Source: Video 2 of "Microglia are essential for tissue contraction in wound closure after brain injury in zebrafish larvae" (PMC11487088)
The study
The authors stab the optic tectum, a region in the upper part of the midbrain, of living zebrafish larvae at 4 days post-fertilisation with a fine metal insect pin (80 µm diameter), film the tissue over the following hours, and ask how the brain wound closes and what part microglia, the brain's resident immune cells, play in it.

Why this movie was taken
It follows neurons and microglia together in one injured, otherwise untreated Tg(Xla.Tubb:DsRed);Tg(mpeg1:GFP) larva. Red (DsRed) labels neurons; green (mpeg1:GFP) labels macrophages and microglia. The larva is anaesthetised, mounted in agarose dorsal side up and imaged live by confocal microscopy. Single panel, 22 frames, 30 min apart; the printed clock (h:min) runs from 00:00 to 10:30. It is not stated how long after the injury 00:00 is, nor whether each frame is one optical plane or a projection. The caption mentions the first 24 h, but this file covers 10.5 h. Scale bar 50 µm.

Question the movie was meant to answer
Where are the green cells and the red cells after the injury, and does the position, number or shape of either change over time?

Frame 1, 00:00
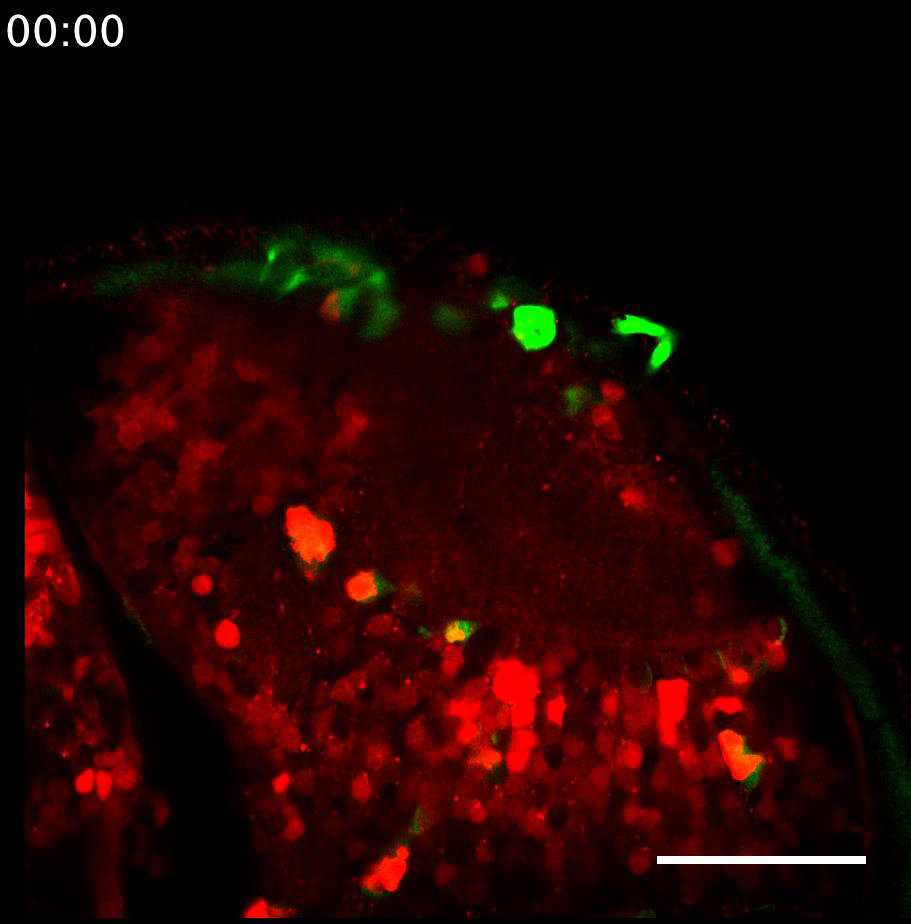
The optic tectum receives input from the eye. Its neurons, marked by DsRed, pack their cell bodies into a deep layer near the ventricle and send processes into a more superficial, cell-poor neuropil. The dense field of neuronal bodies, the dim, nearly soma-free area beside it and the dark gap along one flank, probably ventricle, fit this plan. Microglia, marked by mpeg1:GFP, normally survey this tissue with branched processes and engulf dying neurons. A stab kills neurons and should release damage signals that draw phagocytes in, so the film asks whether these cells gather at the wound and how neurons and tissue rearrange as it closes.

At this first time point mpeg1 cells already occupy two settings. At the brain's outer edge lie one large rounded cell, an elongated bent one and a cluster of dimmer cells; GFP alone cannot tell microglia from other macrophages there. Deeper, several compact bodies carry intense DsRed beside or overlapping GFP, probably microglia loaded with engulfed neuronal material, although close contact or overlap in depth could look the same. Such cargo could also predate the injury, since developing tectum has natural cell death. No wound track is marked, and the dim area may simply be neuropil, so recruitment cannot yet be judged.

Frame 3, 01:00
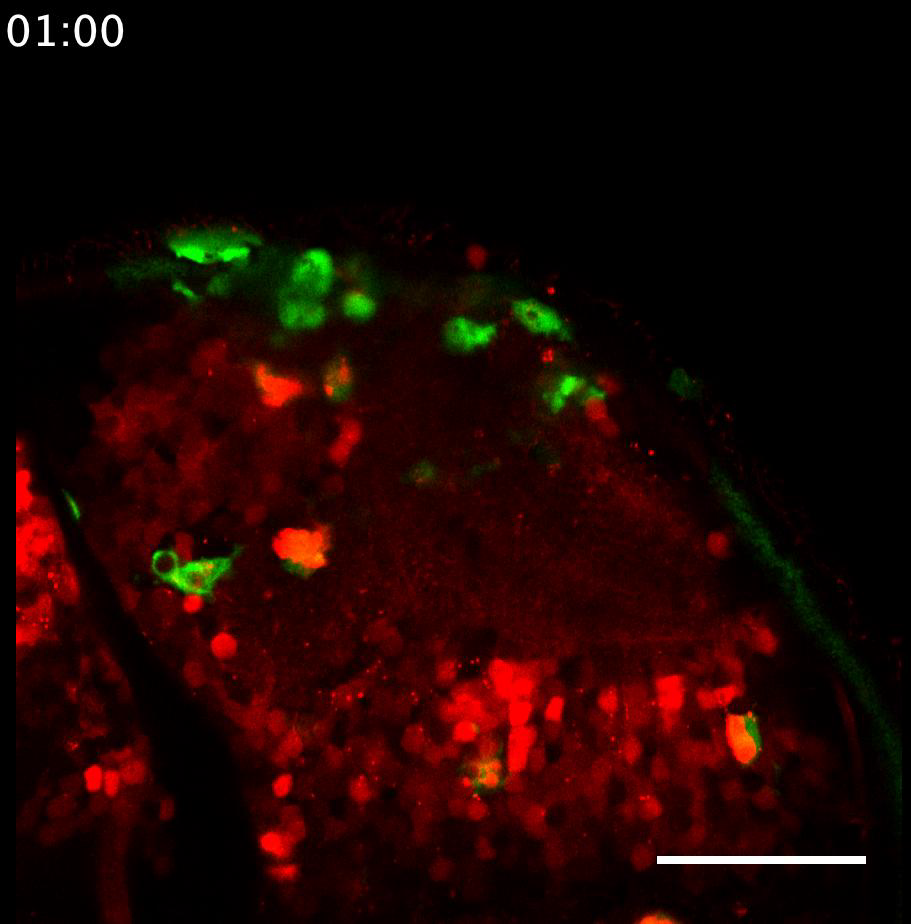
Phagocytes are patrolling and handling cargo while the neuronal layers shift only slightly. DsRed neuronal bodies keep their neighbours, though those at the ventricular corner have moved about 4 µm deeper and the neuropil about 3 µm toward the midline. The larger mpeg1 changes therefore probably reflect motile cells, though some may simply be passing through the optical plane. At the outer edge, the very bright round and bent cells are no longer recognisable. Several separate, compact or irregular cells now lie along the edge and just inside it, suggesting active remodelling and perhaps early inward movement, but not yet convergence on one site.

Near the medial ventricle, a small mpeg1 cell seen at 00:30 has become a larger, pointed cell bearing a hollow ring about 6 µm across and a second pocket with faint DsRed. These are probably phagosomes, their cargo unlabelled or already degraded. On the lateral side, a DsRed mass stretches at 00:30 and then rounds up with its GFP rim, strengthening the engulfment reading over chance overlap. Neither event proves that the cargo came from the stab.

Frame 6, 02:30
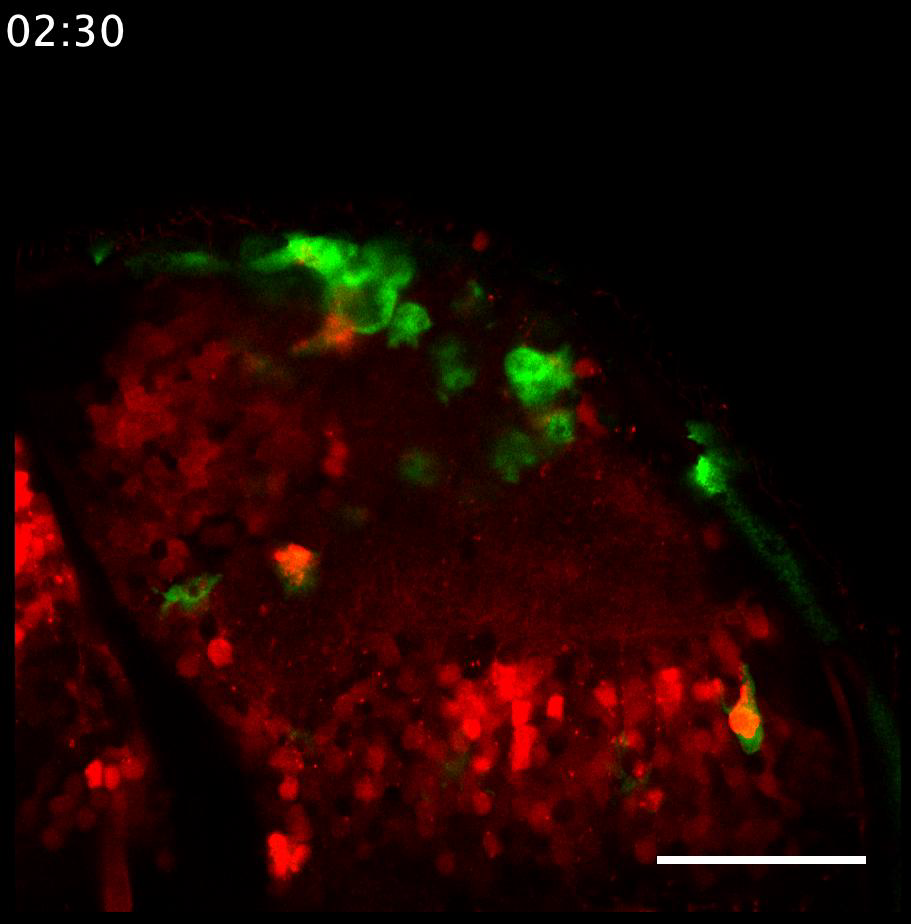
The mpeg1 phagocytes are now gathering into local groups, the first sign of convergence in this film. At the outer edge, cells that stood apart at 01:00 stretch along the surface by 02:00, then form a crowded mass about 40 µm long by 02:30. It curves around a dim space and abuts a tapered DsRed-bearing body, perhaps a phagocyte carrying neuronal debris. A second group assembles further laterally, with fainter cells in the neuropil beneath it. Damage signals could draw them together, but with no wound marked, and cells possibly shifting in depth, recruitment to the stab remains a guess.

The medial microglia-like cell holds several round DsRed inclusions at 01:30, extends a thick arm toward its loaded neighbour at 02:00, then looks smaller and dimmer, having retracted or partly left the plane. The lateral loaded cell stretches out processes while GFP surrounds its DsRed body, further supporting engulfment. The tissue is moving too, slowly: neurons at the ventricular corner have shifted about 6 µm deeper since 00:00 and the neuropil about 5 µm toward the midline, while the deepest layer there moves little. Neighbours travel together, so this looks like tissue deformation rather than neurons migrating singly.

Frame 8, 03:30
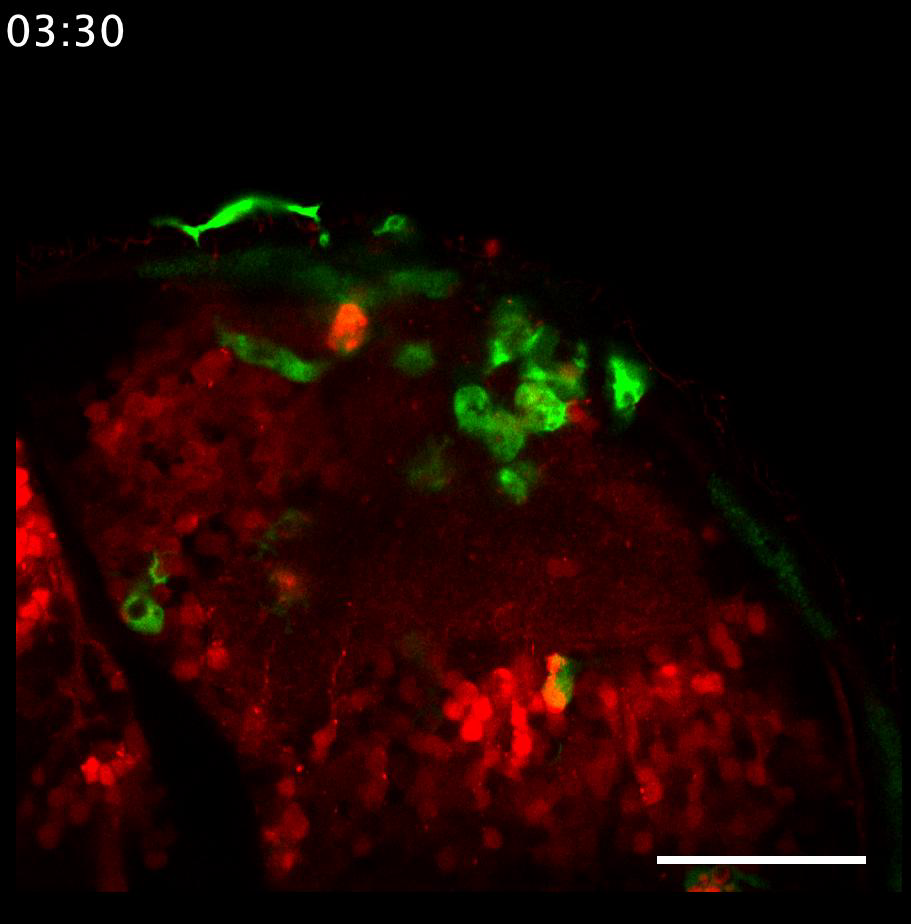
The phagocytes are redistributing, and their gathering now centres on the lateral group. There, vacuolated mpeg1 cells, some with DsRed-bearing pockets at 03:00, become a tight cluster about 35 µm across by 03:30, curving around a small dark space beside DsRed fragments. This fits recruitment to damaged tissue, perhaps the stab, though the wound remains unmarked. The other edge mass breaks up into dim signal, so its convergence at 02:30 was transient or partly a depth effect. An elongated cell now lies along the neuronal layer. Another, about 36 µm long, is stretched at the head's outer surface, probably a skin or meningeal macrophage rather than a microglia.

The medial cell shows DsRed inclusions again at 03:00, then a rounded body with one large, dark vacuole and a branched process. Fused phagosomes or degraded cargo could explain this. A loaded cell appears along the border of the neuronal layer, possibly the lateral one having travelled tens of micrometres medially. Neurons keep their neighbours, but the ventricular corner has now shifted about 8 µm deeper since 00:00, and the outer part of the medial neuronal cluster starts moving laterally, toward the phagocytes, by about 3 µm.

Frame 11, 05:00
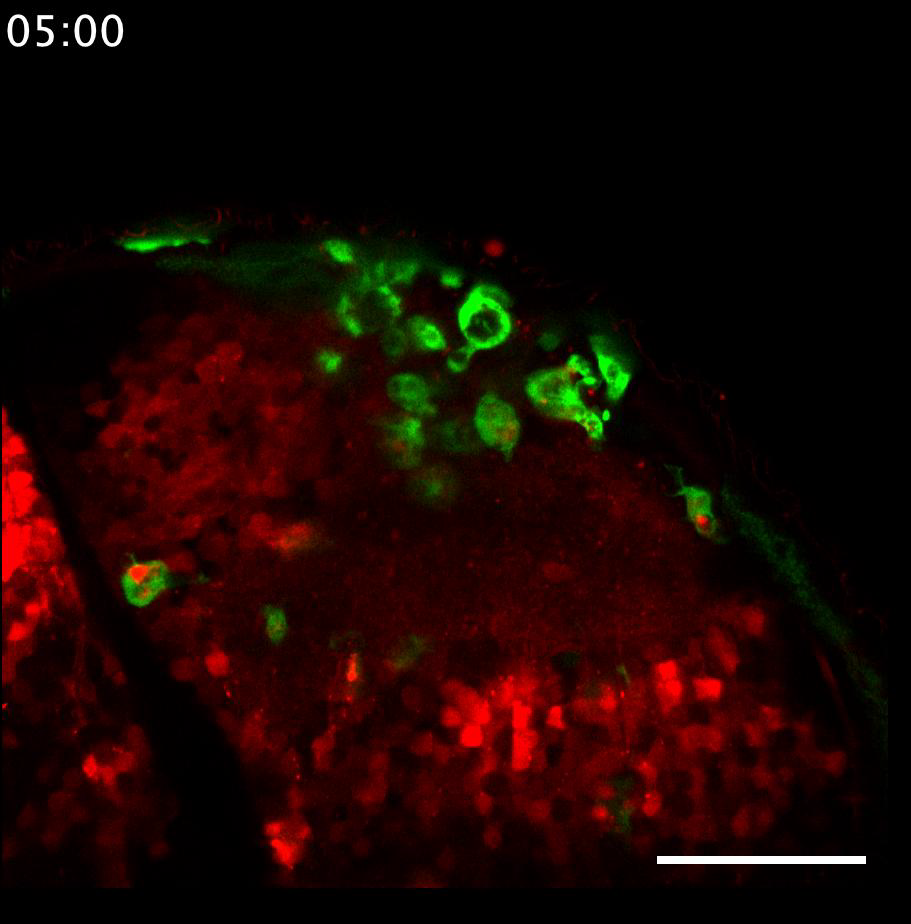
The mpeg1 phagocytes now hold a broad zone of the outer tectum, where the area they occupy has roughly doubled since 00:00. The tight cluster loosens by 04:00, and by 05:00 a dozen or so mostly rounded, separate cells span about 70 µm. Cells reappear where the other edge mass had faded, so its break-up was probably partly a depth effect. Laterally, cells with beaded, vacuolated processes still curve around a small dark gap with DsRed specks, making it a plausible damage site, though unproven.

These cells look busy digesting. One has two vacuoles at 04:30, then a single cavity about 8 µm wide, perhaps by phagosome fusion. Others carry faint DsRed grains, and a cell on the lateral flank shows a round DsRed inclusion at 05:00. The large DsRed-bearing body is lobed at 04:00 and gone by 04:30, when a dim GFP ring lies there; breakdown or movement out of plane could explain this.

The medial cell regains bright DsRed cargo, suggesting repeated uptake. The loaded cell at the neuronal border moves among the neurons by 04:00 and is later lost. The tissue flanking the phagocyte zone is drawing together: from 00:00 to 05:00, the outer medial neurons and the neuropil beyond approach by about 7 µm. A contracting wound could do this, as could growth or depth drift.

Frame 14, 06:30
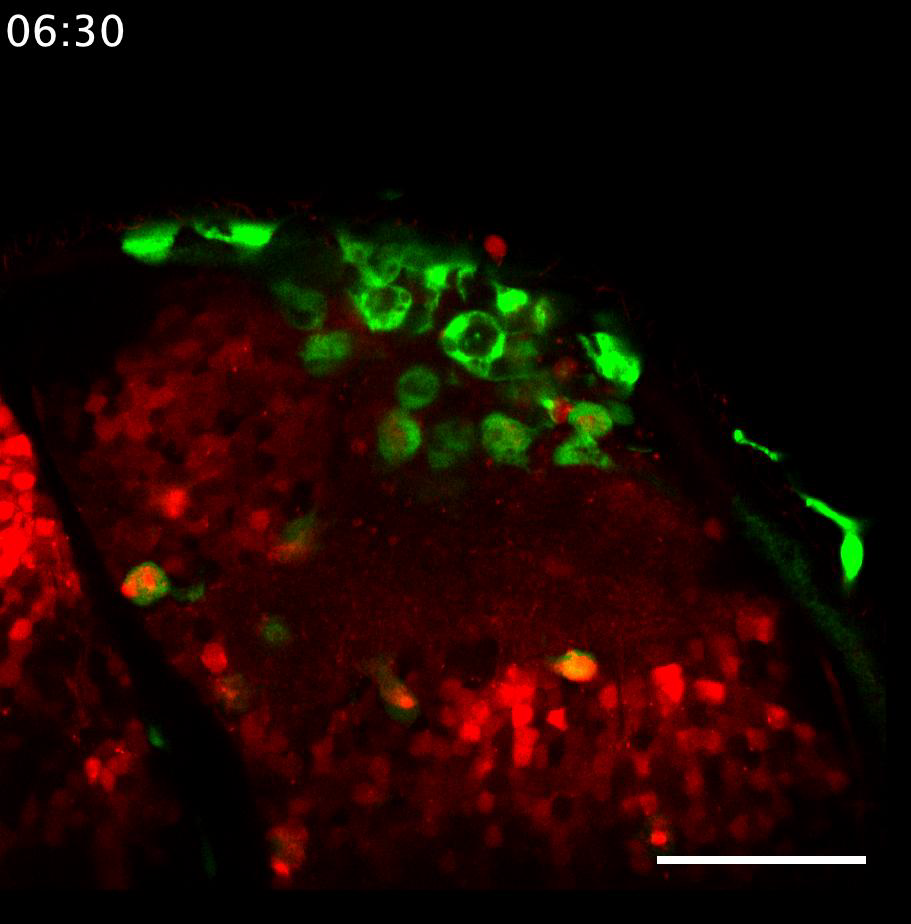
The phagocytes are now staying and digesting more than gathering: the mpeg1 population still occupies the outer tectum, about 85 µm across, without pushing deeper. One cell's cavity looks folded at 05:30, then is round again from 06:00, about 8.5 to 9 µm wide around a small central speck. Its width differs little from 05:00, so this looks like a lasting compartment more than a swelling one. Zebrafish microglia fuse phagosomes with a single large gastrosome holding membrane fragments and lipids (PMC13250125), which this cavity may be. A neighbour rounds up around its own cavity with smaller vacuoles beside it.

Laterally, the cells no longer outline the dark gap, which weakens my use of it as a fixed damage site. They now press around a DsRed fragment, perhaps remaining neuronal debris.

Clearance probably also continues deeper: the medial cell holds several DsRed inclusions at 06:00, and by 06:30 a cell at the neuropil border has nearly overlapping GFP and DsRed, consistent with heavy loading. Bright, stretched cells at the head's surface suggest a separate, mobile macrophage population. Neuronal layers move little more in this interval: the outer medial cluster gains under 2 µm, so the earlier tissue shift has nearly paused.

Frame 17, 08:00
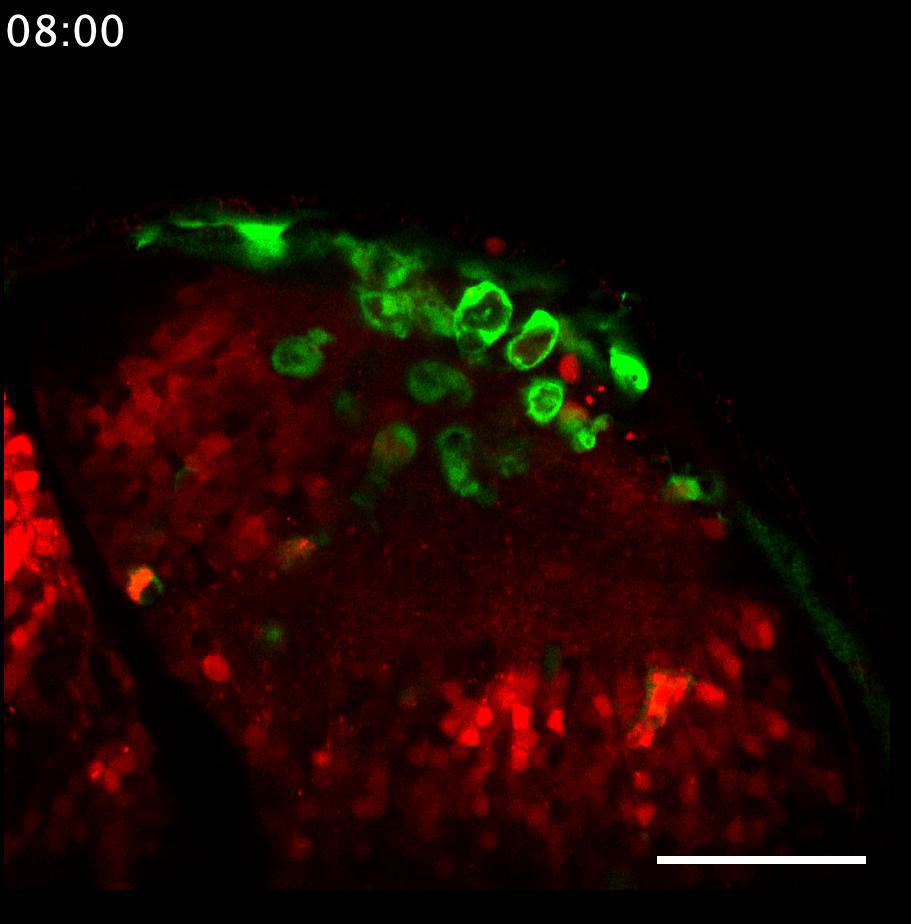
The outer tectum's phagocytes are still working through cargo, and some debris next to them persists. Two compact DsRed bodies and smaller specks, probably remains of dead neurons, lie among mpeg1 cells from 07:00 to 08:00, one now partly overlapped by GFP. Uptake may be slow, or new fragments may replace those removed. The large-cavity cell stays but shows folded internal material. By 08:00 a lateral neighbour has an oval cavity filled with dim DsRed, perhaps a cell that carried smaller DsRed grains earlier. This ties at least one large cavity to neuronal cargo, probably diluted or partly degraded.

Deeper, the loaded cell at the neuropil border shifts by about 10 µm and back. At 08:00 GFP instead outlines an irregular DsRed mass about 25 µm laterally, either that cell extending among neurons or another one. The medial cell gains a dark vacuole beside its cargo. The surface cells on the lateral head are gone by 07:00, fitting a mobile population. Neurons flanking the phagocyte zone shift by no more than about 1 µm in this interval, so the tissue is nearly still while the phagocytes keep moving.

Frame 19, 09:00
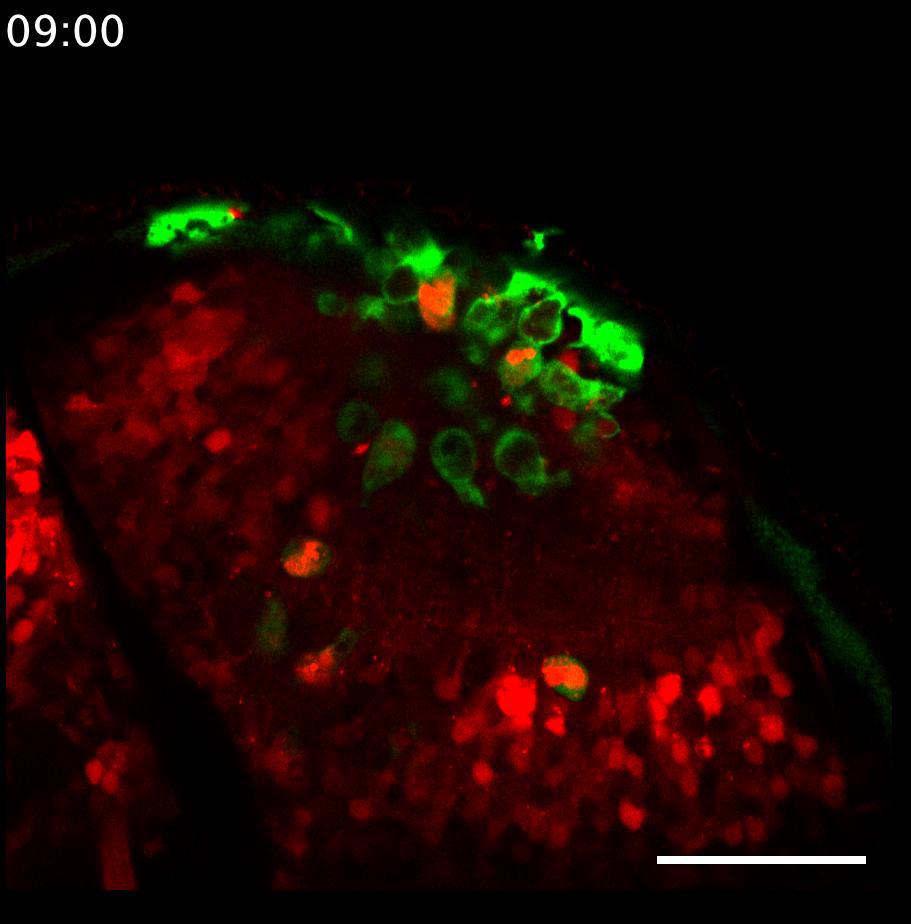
The outer phagocytes are still engulfing or carrying neuronal material while their crowd tightens somewhat, its outliers on both flanks no longer seen. By 08:30 a brightly DsRed-filled body, about 10 µm across with overlapping GFP, appears among the edge cells and stays. By 09:00 a neighbour also holds bright inclusions. These could be newly eaten neurons or loaded cells entering the plane. Denser mpeg1 cells now press around a dark gap with DsRed debris, reviving that spot as a possible damage site.

The medial neurons are moving again: the outer part of their cluster shifts about 4 µm toward the phagocytes between 08:00 and 09:00, narrowing the span to the opposite neuropil by about 3 µm. This is the direction a closing wound would give, though a change of focus could contribute.

At the group's deep border, three teardrop-shaped cells point tails inward yet barely advance; the most lateral opens a cavity about 8 µm wide, probably a swelling phagosome or one coming into focus.

Deeper, the irregular loaded cell rounds up and seems to travel about 20 µm medially by 08:30, then pauses, supporting a motile phagocyte rather than a neuron. The neuropil-border cell also rounds up, while the medial cell is lost from view.

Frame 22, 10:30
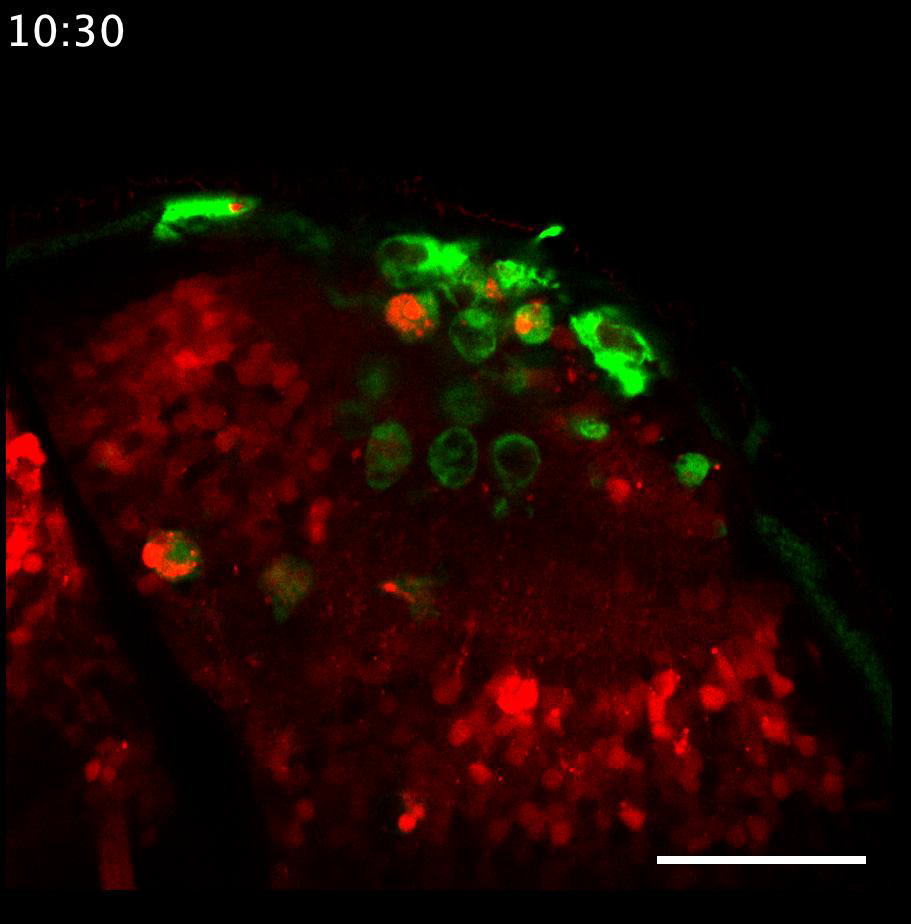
The outer phagocytes stay concentrated and keep processing cargo, while their lateral ring comes apart. mpeg1 cells still ring the dark gap at 09:30, but by 10:30 the ring has broken into rounder, separate cells and only scattered DsRed fragments remain there. The crowd as a whole does not spread, though its visible area falls by about a sixth from 09:00. The gap may have filled, or it was just space between cells, so wound closure isn't shown.

The DsRed-filled edge body rounds up with a clear GFP rim and separate grains, favouring a phagocyte with compartmentalised neuronal cargo over an intact neuron. The teardrop cells withdraw their tails by 09:30 and stay put, rounded and vacuolated, probably digesting.

Elsewhere phagocytes may remain mobile: a loaded cell, if the same one, crosses about 30 µm toward the ventricle between 09:30 and 10:00, unless the earlier medial cell has come back into view. The loaded cell at the neuropil border is lost from view.

Over the film, phagocytes gather, engulf and mostly stay. Neurons keep their neighbours but move as tissue: the two flanks of the phagocyte zone approach by about 13 µm, from 104 to 91 µm. Closure driven by damage is plausible, but without a marked wound or uninjured control it remains inference.

